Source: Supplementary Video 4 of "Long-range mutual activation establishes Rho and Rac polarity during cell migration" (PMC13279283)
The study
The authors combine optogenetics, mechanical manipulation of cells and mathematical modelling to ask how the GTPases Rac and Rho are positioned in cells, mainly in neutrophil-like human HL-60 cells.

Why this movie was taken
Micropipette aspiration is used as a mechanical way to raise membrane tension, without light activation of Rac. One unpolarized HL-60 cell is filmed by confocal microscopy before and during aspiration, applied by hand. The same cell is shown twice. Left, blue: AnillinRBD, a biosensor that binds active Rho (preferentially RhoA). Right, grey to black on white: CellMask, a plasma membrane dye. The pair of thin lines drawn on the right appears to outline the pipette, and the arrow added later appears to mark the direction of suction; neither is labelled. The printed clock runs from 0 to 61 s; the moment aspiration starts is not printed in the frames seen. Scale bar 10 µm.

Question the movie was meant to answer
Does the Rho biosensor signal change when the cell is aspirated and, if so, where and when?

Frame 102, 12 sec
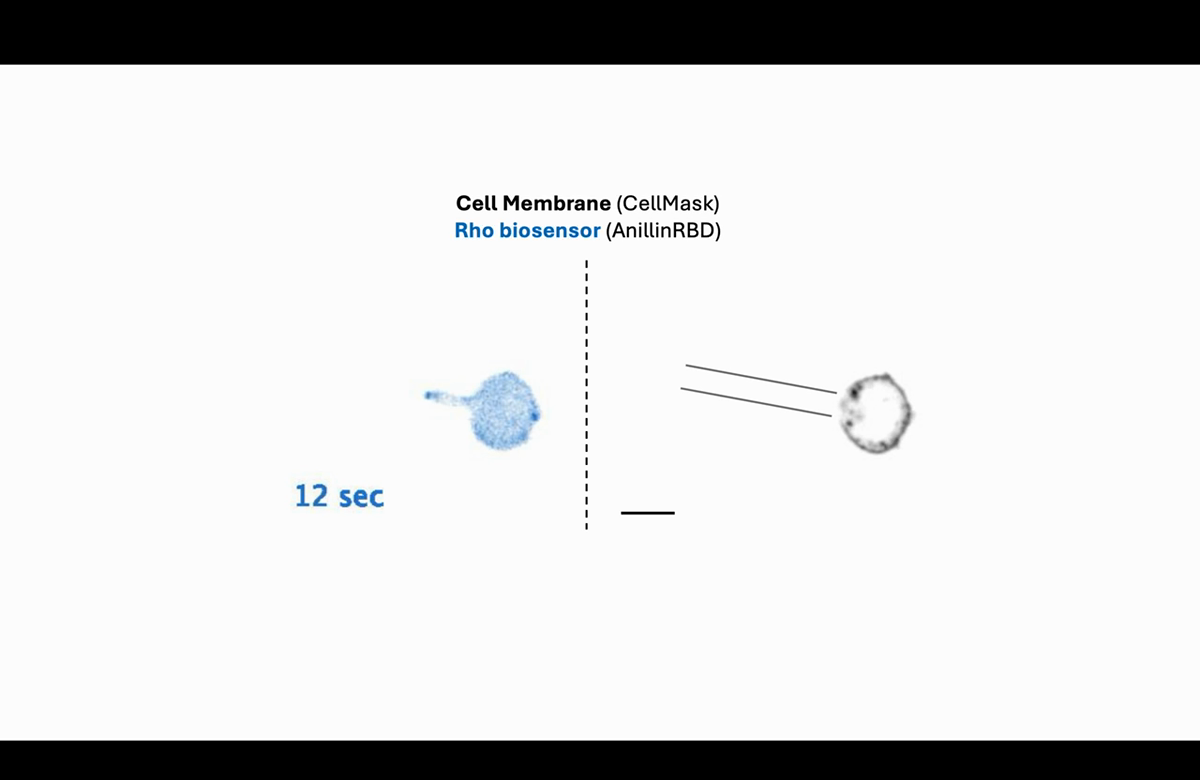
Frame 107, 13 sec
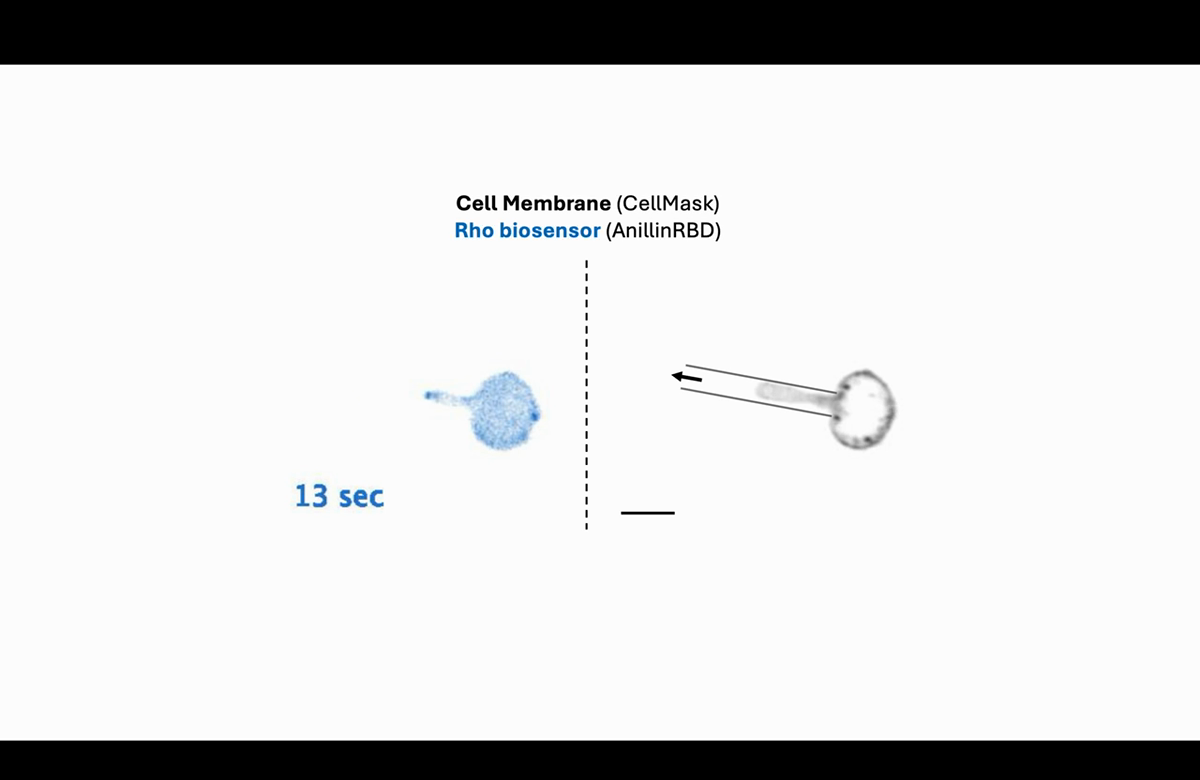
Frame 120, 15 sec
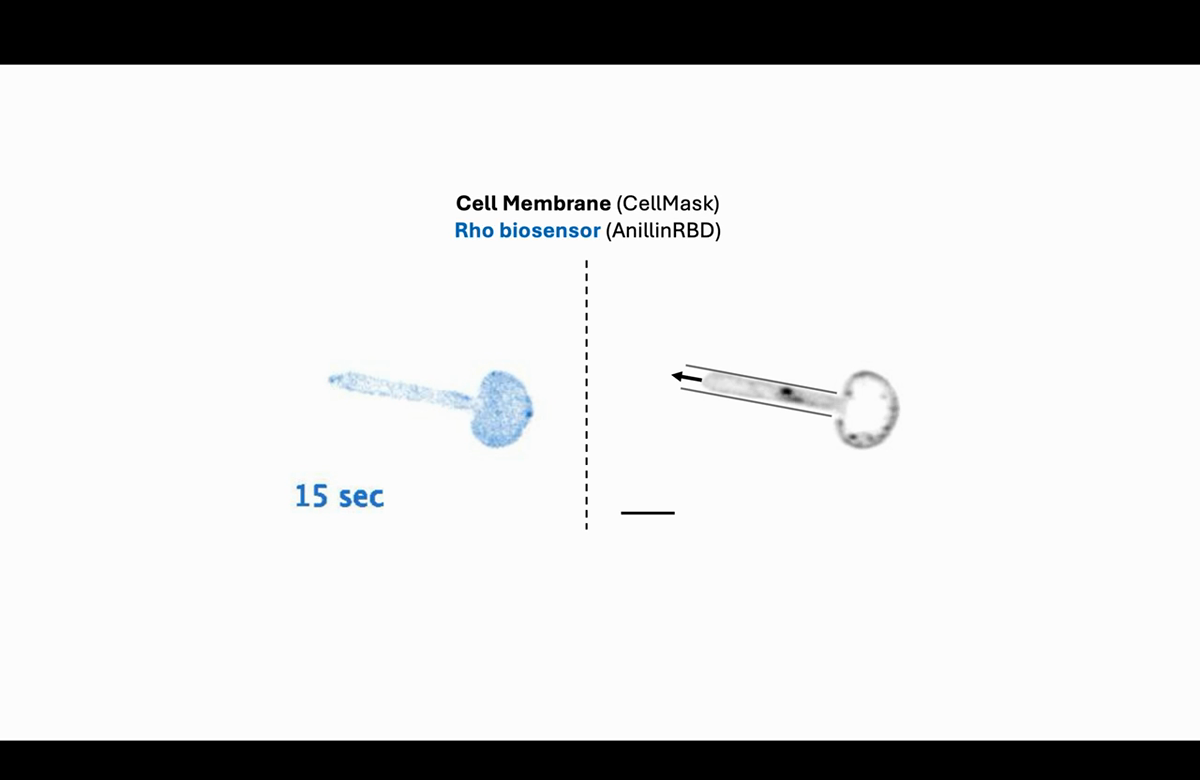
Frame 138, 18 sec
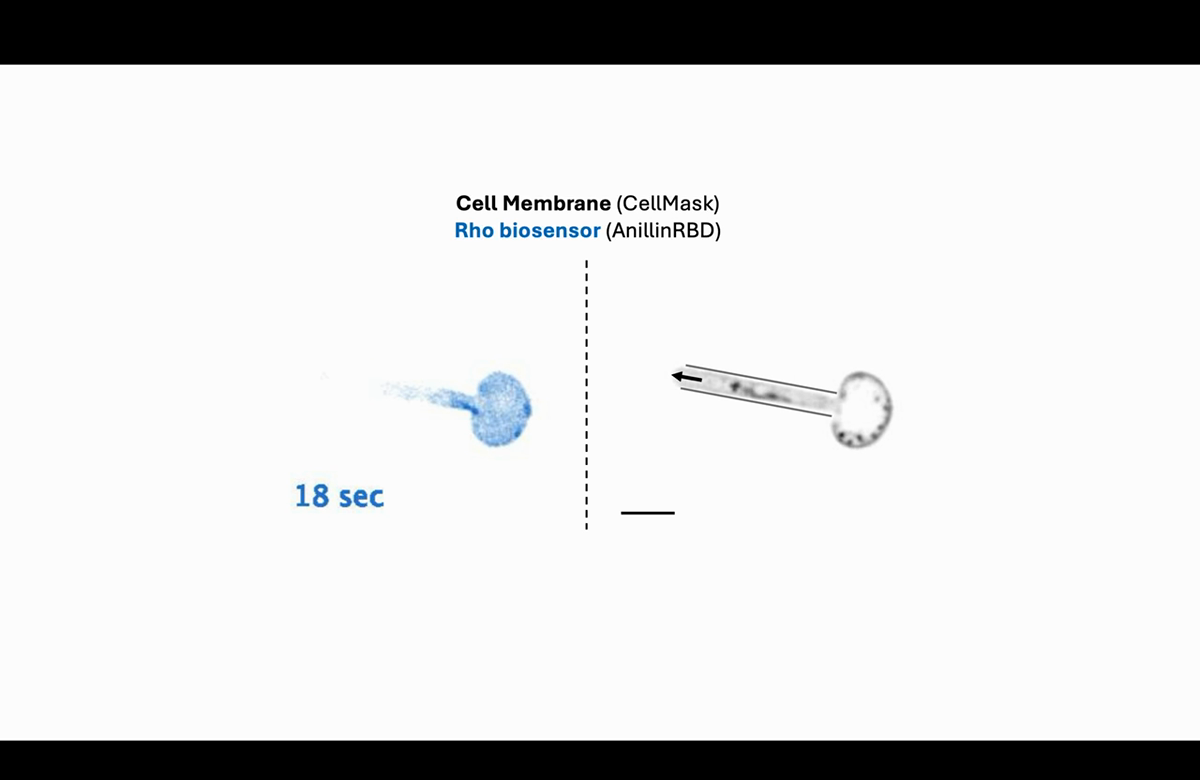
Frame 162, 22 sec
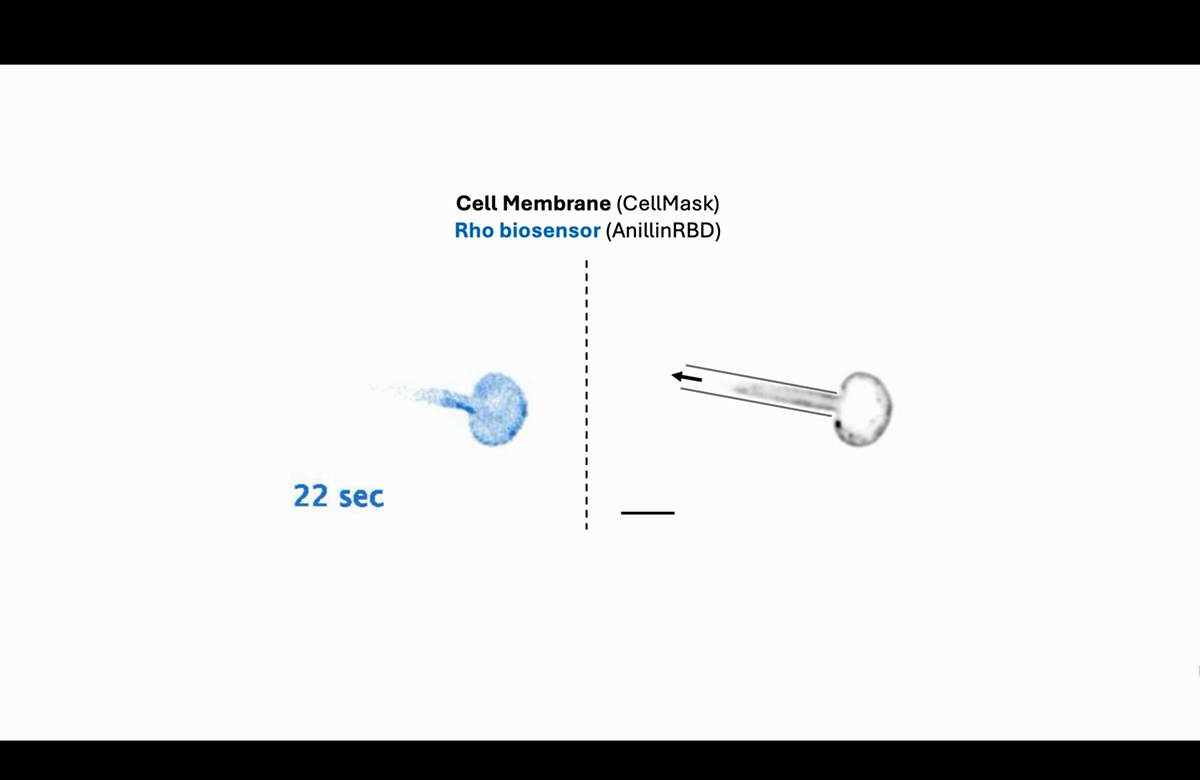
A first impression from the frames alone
Rho sensor builds up far from the pull only after the fast deformation has slowed, about 10 s later. Seen: the tongue enters at about 11-12 s and lengthens rapidly to 18 s. The clear far-edge rise in AnillinRBD begins near 23 s and lines much of that edge by 28-31 s, while the interior stays level. Established: cells often hold folded membrane reserves, and in other cells tension has mostly been found to spread faster than this delay. Inference: Rho may respond to tension that climbs once reserves become costly to unfold, rather than to strain or flow itself. A slow GEF or sensor-binding step would give the same lag. The onset of slow yielding and the onset of Rho roughly coincide, but one cell cannot separate these explanations.

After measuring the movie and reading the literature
Rho rises after suction; its delay is unclear
In one white-blood-cell-like cell sucked into a pipette, a Rho sensor brightens on the far side roughly 6 to 12 seconds after the pull begins, but the image jumps in one frame just as the rise starts, so this single cell cannot show whether the delay is mechanical.

What is untested comes first. Neither tension, pressure nor membrane reserve was recorded, suction was by hand, and the key moment coincides with an image jump. The proposed cause therefore cannot be tested in this movie.

The rise itself is sound. In this one aspirated cell, far-rim Rho sensor relative to the interior goes from 1.49 +/- 0.09 to about 2.3, and 2.5 late. The membrane dye there falls, so membrane piling up is not the reason. A useful control sits in Video 5: one Rictor-knockout cell, drawn into a pipette in the same way and also shrinking, shows almost no far-rim change by the same measure, about 1.3 to 1.4. That argues against crowding or optics as the source of the rise, with one cell on each side. The paper's larger sets agree.

The timing is partly as described. The tongue appears at 12 s. For six frames the rim is flat, 0.00 +/- 0.10 from baseline against an eventual rise of 0.82. The rise is 24% at 18 s, 62% at 20 s, 25% at 21 s, 74% at 22 s and 96% at 24 s. The reader's start at 23 s is thus the end of the rise, not its beginning; onset is no later than about 6 s after entry, half-rise about 8-10 s.

But between 17 and 18 s the whole image changes: interior 22% brighter, visible tongue cut from 189 to 111 px, filled tongue turned to streaks, dye spots gone. I infer a shift of focus or height, though edge sharpness hardly changes. Sensor per dye on the lower flank is already up at 12-13 s, mainly because dye falls, so an earlier start is possible but not shown. Nor does Rho start when yielding slows: tip growth decelerates from 14 s, and the tip is lost from view after 17 s.

The paper plots three other aspirated cells with the start marked; all three rise within about 3 s and then ramp for tens of seconds. Its Supplement already models tension as membrane folding and unfolding, with slow spread. Aspiration of other cell types is shown as endpoints only.

I conclude that the rise and its ramp are in the source paper, and that a short true delay in this cell is possible. Slow signalling is the simplest reading; a reserve threshold is allowed, not supported (about 7%). Pressure steps with locked focus and a tension readout would decide.

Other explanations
1. Membrane reserve must be used up before tension rises (first reader), about 10%. For: flat interval, then rise; dye rim and puncta fall during entry, as unfolding might give; the source model treats tension as folding/unfolding. Against: no tension, pressure or reserve measured; slowing precedes the jump by 3-4 s; 3 of 3 plotted traces start promptly.

2. Slow signalling or sensor binding, about 50% as a main contributor to the delay. For: mTORC2 required; radius-to-Rho delay of about 40 s in one hypotonic data set. Against: other hypotonic averages, and the 293T and HeLa averages, start with little delay.

3. Slow spread of tension from pipette to far side, about 15%. For: the source model has diffusive tension spread with homogenisation over longer than several minutes. Against: the far pole rises before the top flank, which lies nearer the pipette; work cited in PMC12657936 finds spread in under 1 s in several cells.

4. Image jump creates the whole rise, about 4%. For: coincidence. Against: it keeps rising after the jump.

5. Crowding as the body shrinks, about 4%. Against: the knockout cell shrinks without the rise.

Percentages for 1-3 concern the delay and can overlap with optical masking.

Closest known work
Nearest: the source, PMC13279283 (opened). Same assay, sensor and rise; three plotted traces start promptly. What is left as new is at most a roughly 6 s silent interval in one cell, confounded by an image jump.

PMC4900667 (opened in passages): neutrophil-like cells, tension through PLD2 and mTORC2; reports delayed WAVE2 loss in knockdowns and raises membrane reservoirs as important. Differs: actin regulator, no Rho under suction.

PMC12657936 (opened in passages): speed and gradients of membrane tension. No Rho kinetics found in them.

PMC6863396 (opened in passages): low rear tension, caveolae and Ect2 activate RhoA; hypotonic shock impairs RhoA activation. Opposite sign, different cells.

PMC11580022 and PMC11166569: abstracts only.

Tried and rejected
My first report called the lag mainly an artefact and said no other opened movie showed aspiration. Both were too strong or wrong: the 12-17 s rim is flat, and Video 5 holds a Rictor-knockout aspiration clip.

Fixed-width mean rim: noisy; gave onset near 22 s, closer to the first reader. A check right-panel masks included the pipette lines; its sector values were not used. Outer-edge width did not change at the jump, which counts against simple defocus; the case for a plane or height change rests on tongue, brightness and puncta. Delayed-exponential fit t0 15.5-17.5 s uses only frames after the jump and a baseline from before it.

A coarse rim/core measure also rises after water in the Rictor-knockout hypotonic cell (about 0.67 to 1.06), against my statement that this cell is flat; by eye no rim is seen and the cell also rounds and swells, so that measure is unreliable there. I did not remeasure it. Video 2 was judged by eye only.

